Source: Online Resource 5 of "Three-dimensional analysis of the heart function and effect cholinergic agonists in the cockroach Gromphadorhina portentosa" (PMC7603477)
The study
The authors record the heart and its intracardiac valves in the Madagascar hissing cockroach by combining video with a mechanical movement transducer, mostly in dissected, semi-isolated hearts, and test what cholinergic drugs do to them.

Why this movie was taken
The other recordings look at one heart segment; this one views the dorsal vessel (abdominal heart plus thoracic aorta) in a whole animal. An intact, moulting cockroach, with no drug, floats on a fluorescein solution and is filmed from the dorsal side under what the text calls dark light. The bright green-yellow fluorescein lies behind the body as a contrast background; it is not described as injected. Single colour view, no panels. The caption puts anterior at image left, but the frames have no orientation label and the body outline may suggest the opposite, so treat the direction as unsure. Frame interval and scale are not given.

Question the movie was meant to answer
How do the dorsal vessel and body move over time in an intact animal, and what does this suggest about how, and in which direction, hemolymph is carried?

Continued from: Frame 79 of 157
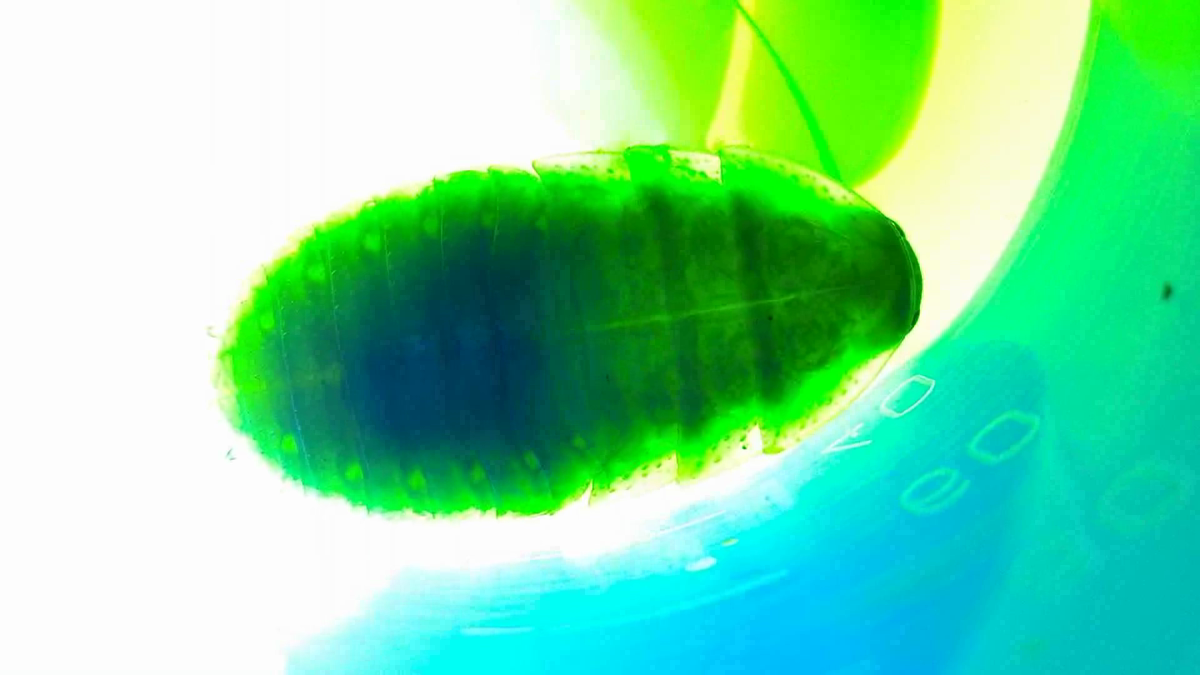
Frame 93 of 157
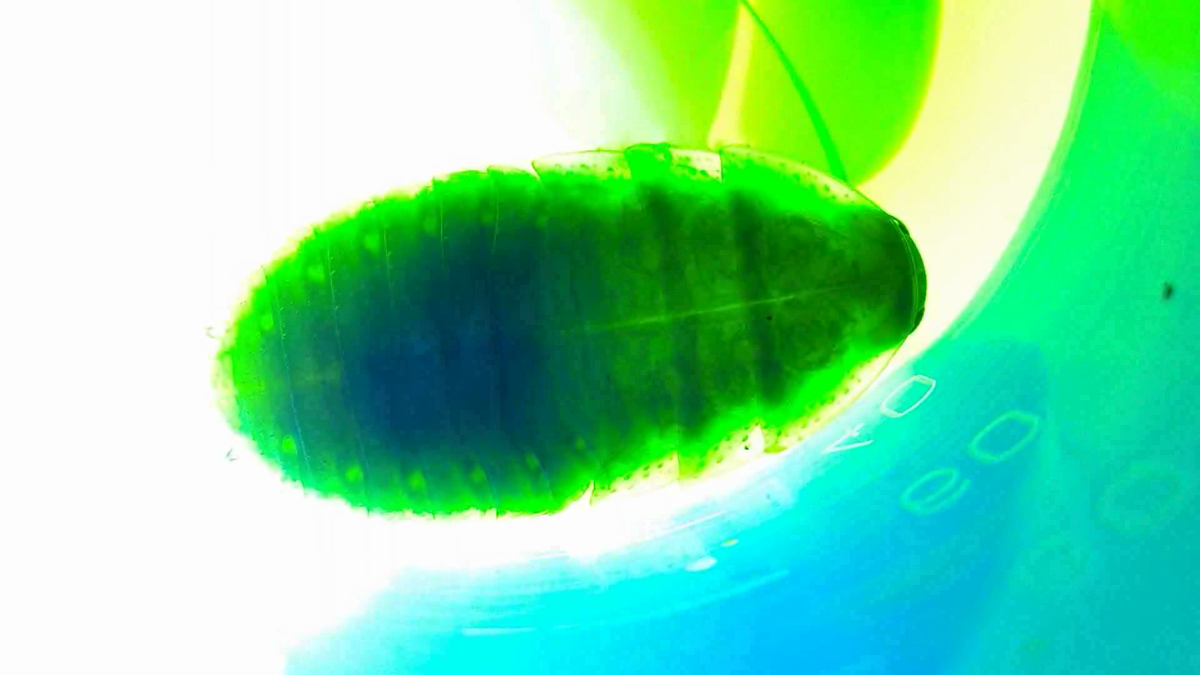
The animal relaxes from its third stroke. The head cap moves out and the thoracic midline slips back over the first few frames, while the abdominal tip stays drawn in until about frame 84 and then returns rearward. By about frame 88 the body is near its resting length and holds. The front thus re-expands before the rear. One possibility is that fluid or air pressed toward the front helps push the soft neck out before the abdominal muscles let go; different muscles relaxing at different times would look the same.

The return to rest after every stroke supports active contraction followed by passive re-expansion, though no muscle activity is recorded. The thoracic streak neither widens nor carries a pulse, and changes in how far it can be followed come in blocky steps typical of compression, so aortic filling and flow direction remain unresolved.

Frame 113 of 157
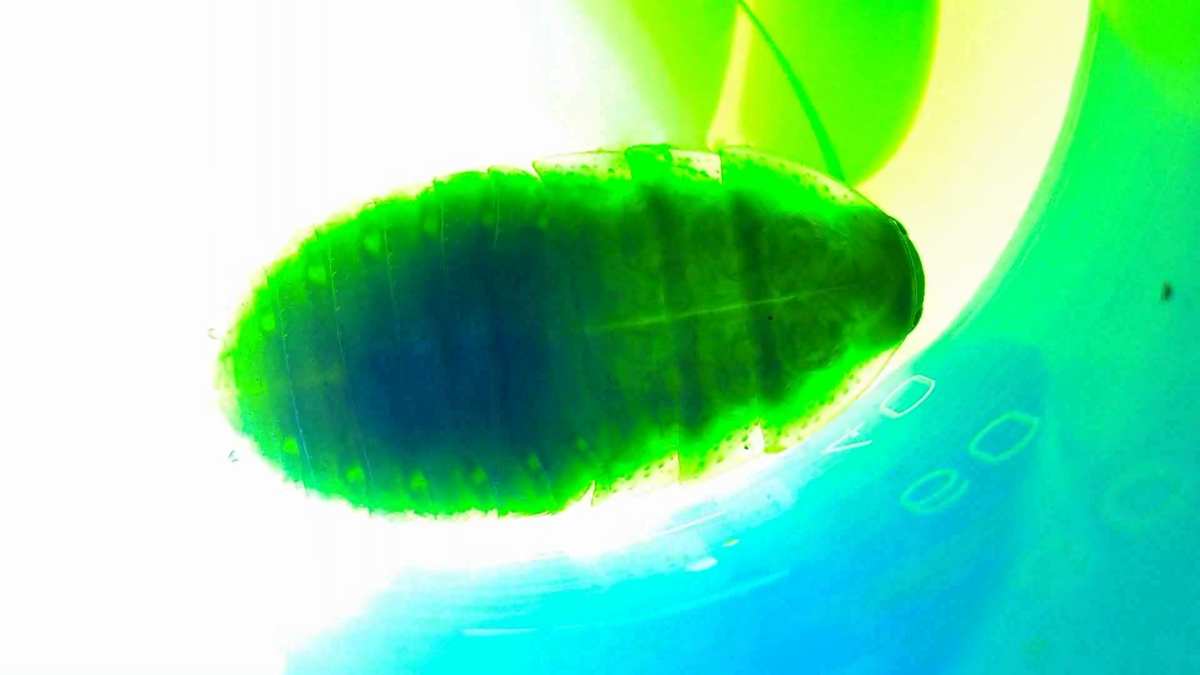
The animal makes a fourth shortening stroke and begins to recover. From about frame 103 the head cap draws back and the abdominal tip, flank spots and segment borders move headward together. The thoracic midline follows one or two frames later and swings farthest, and the body is shortest at about frames 108–112, by about 0.65%. The rear abdomen also narrows slightly. By frame 113 the body has started to lengthen again. The spacing from the third stroke is about 30 frames, and the sequence repeats in the same order, as expected from a motor rhythm in the body wall.

The thoracic streak rides headward with the plates but does not narrow, widen or carry a pulse. A dorsal vessel could be squeezed or refilled as body pressure changes, but the view does not show it. Nor does the stroke fix flow direction: shortening from the rear might favour hemolymph moving toward the thorax, which remains a guess.

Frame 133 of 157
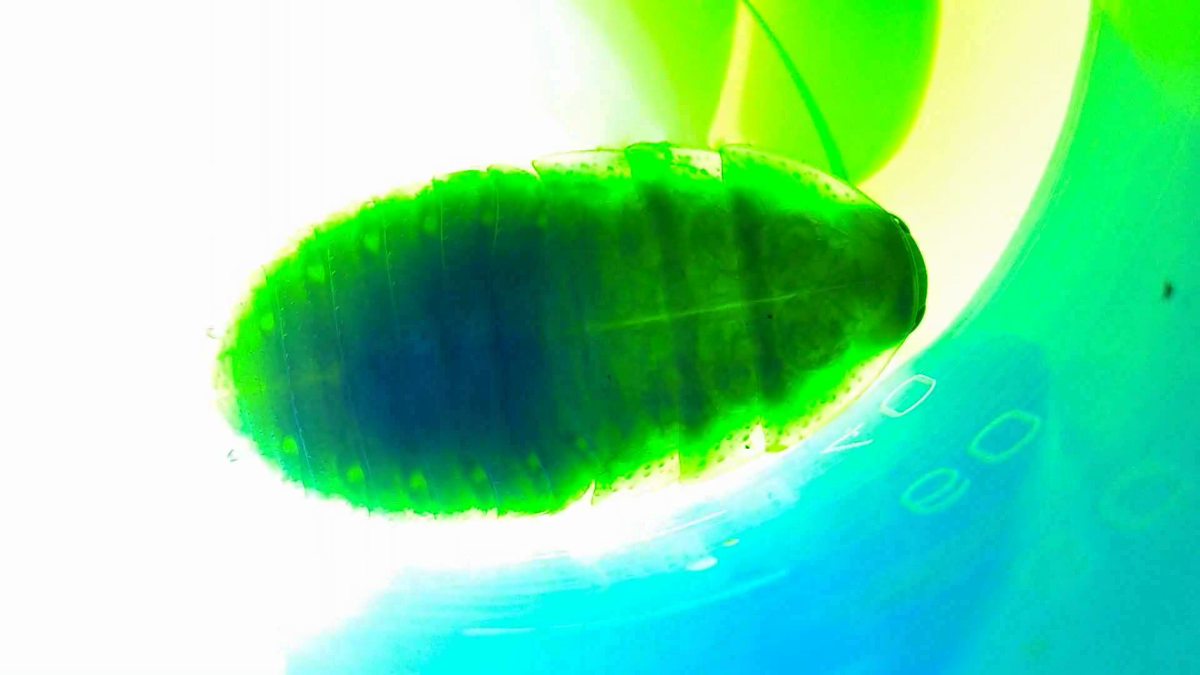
The animal finishes relaxing from its fourth stroke and then rests. The head cap moves outward and the abdominal tip and flank spots slip rearward until about frame 119, after which the body holds a nearly constant length for the rest of the interval. Early recovery followed by a long hold matches the earlier pauses, so the animal again spends more time at rest than contracting. During the hold, no visible body-wall movement is displacing hemolymph or tracheal air.

The resting body lies slightly farther headward against the dish than it did early in the movie. Because it floats, small strokes could have shifted it, though passive drift is as likely. The thoracic streak keeps its course and width and carries no travelling bulge. A heart beating between strokes, if present, does not show through the cuticle, and flow direction remains open.

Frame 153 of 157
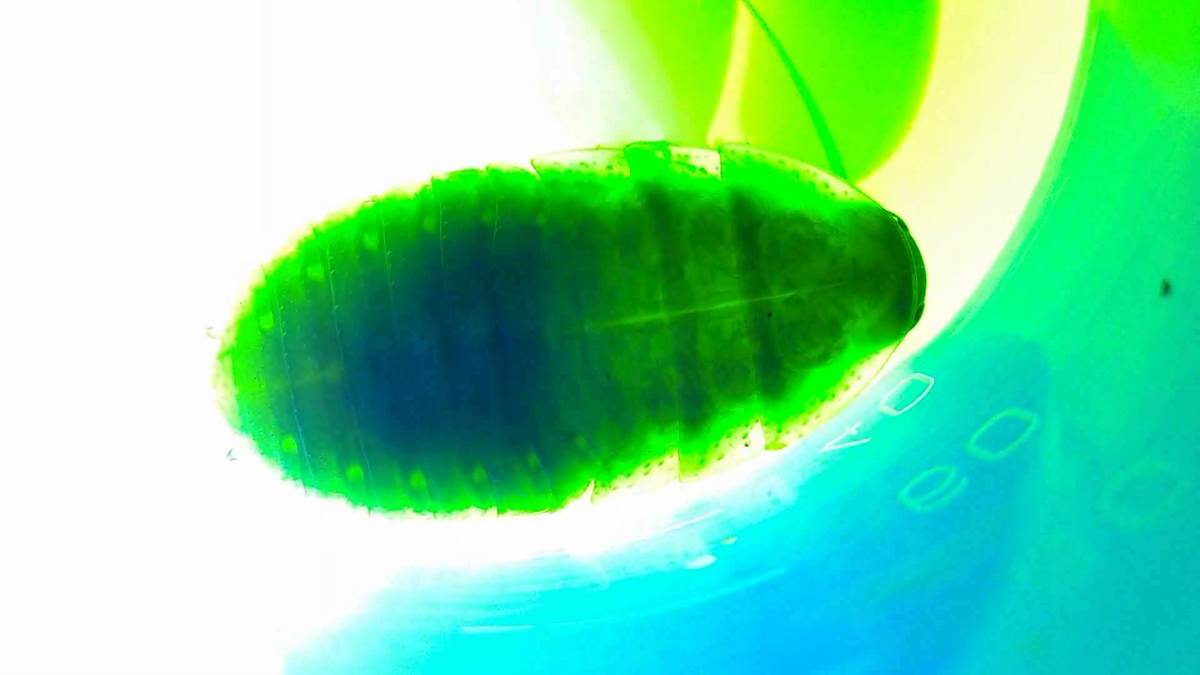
The animal makes a fifth shortening stroke and recovers from it. The abdominal tip and flank spots start headward near frame 135, the head cap draws back, and the thoracic midline swings headward about three frames after the rear abdomen. The body is shortest at about frames 140–143, by about 0.75%, and is nearly back to length by frame 147. The head cap ends slightly farther out than before. This stroke comes about 32 frames after the fourth, close to most earlier spacings, so a recurrent body-wall rhythm is now well supported.

Ventilatory pumping is a likely function, with hemolymph shifted at the same time. Rhythmic strokes that help free a moulting animal from its old cuticle could look the same, and neither airflow nor hemolymph flow is visible here. The thoracic streak moves with the plates without a travelling bulge, so the rhythm should not be read as the heartbeat, and flow direction is not shown.

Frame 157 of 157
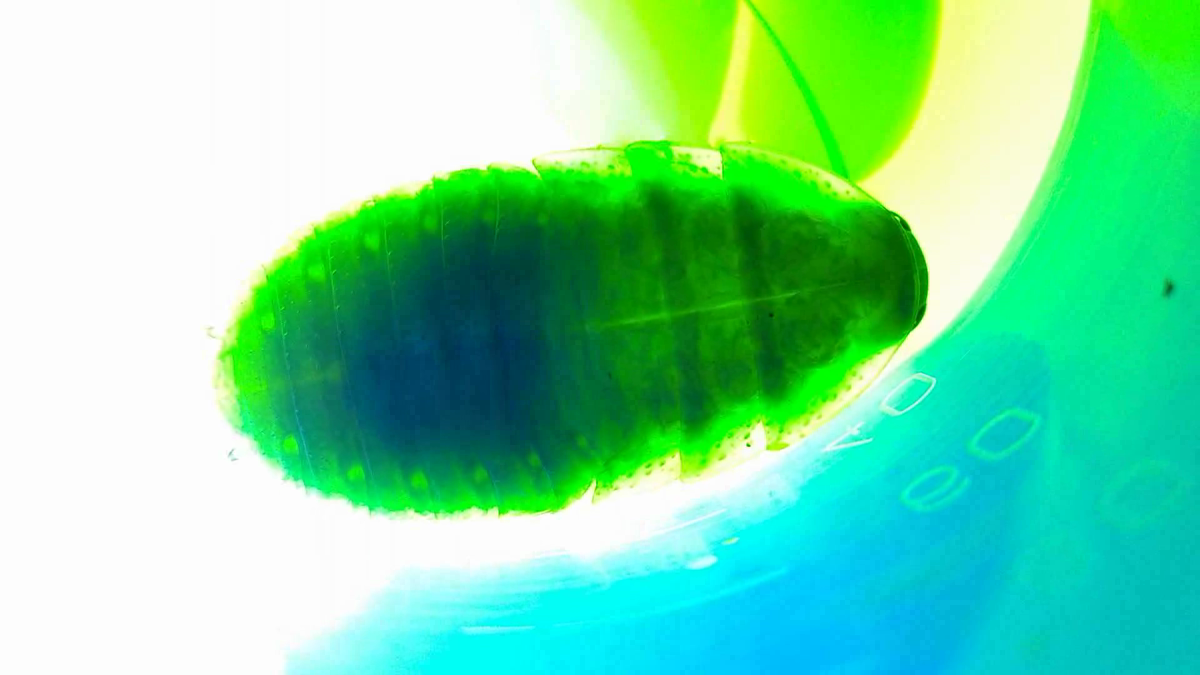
The animal ends the movie at rest between strokes. The head cap and thoracic speck keep their spacing, while the abdominal tip slips very slightly rearward relative to the dish printing, probably the last of the relaxation or floating drift. No new contraction begins in these frames, as expected so soon after the fifth stroke.

The thoracic streak keeps its course and width without a travelling bulge. Its persistence throughout suits an ecdysial line at least as well as an aorta, whose filling might show poorly because the fluorescein lies behind the body and does not label hemolymph.

Across the movie, the animal made five brief strokes, each shortening the body by under 1% as the abdomen drew headward and the head cap drew back, with rests between. Such strokes probably ventilated the tracheae and must have pressed on the hemolymph, but no flow was visible. Cardiac pumping may have continued unseen, and flow direction remains unresolved.

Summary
In insects generally, the abdominal heart fills through paired ostia and contracts to send hemolymph along the aorta, mainly headward; it returns through the open body cavity, and abdominal strokes can help. In this moulting animal, light from the fluorescein behind it passes through the margins and thorax, while the opaque mid-abdomen, probably gut contents and fat body, hides much of the heart.

The animal made five small, brief strokes, greatest near frames 6, 38, 79, 110 and 141, about 31–41 frames apart. In each, the abdominal tip and flank spots moved headward, the rear flanks came slightly inward and the head cap drew back, shortening the body by about 0.6–0.75%. In the four strokes whose start was recorded, the thoracic midline moved headward one to three frames after the rear abdomen. The body then re-expanded and rested. Frame 44 is an earlier resting frame out of sequence, not a movement. The thoracic streak moved with the plates but kept its course and width, without a travelling pulse. The movie ends at rest.

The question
The movie answers how the body moves: it contracts and relaxes rhythmically, closing in from the abdomen, flanks and head end. Abdominal pumping is known to raise hemolymph pressure and may serve ventilation, circulation or both (PMC6465363), so these strokes probably moved some hemolymph. The movie does not show how the dorsal vessel moves: I identified no heartbeat, and no bulge ran along the thoracic streak, which may not be the aorta. Flow direction is not answered, because the fluorescein does not label hemolymph. In the authors' dissected preparation (Online Resource 6), where dye enters the vessel, boluses visibly run along it away from the end labelled anterior. That shows what flow can look like when labelled, but not its direction in this intact animal. Weak or hidden beats are not excluded.

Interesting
1. The body-shortening strokes recur with rests between them. I am fairly confident of the rhythm, but not of its function: ventilation, circulation or shedding of the old cuticle could each explain it. A related blaberid cockroach breathes mainly by abdominal pumping (PMC7563770). Recording carbon dioxide, hemolymph pressure and heartbeat together, in moulting and intermoult animals, would separate these.

2. The thoracic midline shifts headward slightly after the rear abdomen moves. This could be hemolymph or air pressed forward, or thoracic muscles acting later. My confidence in the order is moderate and in the cause low. Pressure sensors in abdomen and thorax, or thoracic muscle recordings, would test it.

3. The thoracic midline streak persists without pulsing, which suits an ecdysial line at least as well as an aorta. My confidence is low to moderate. Histology, or injecting a hemolymph tracer and checking whether the streak fills and pulses, would separate them.

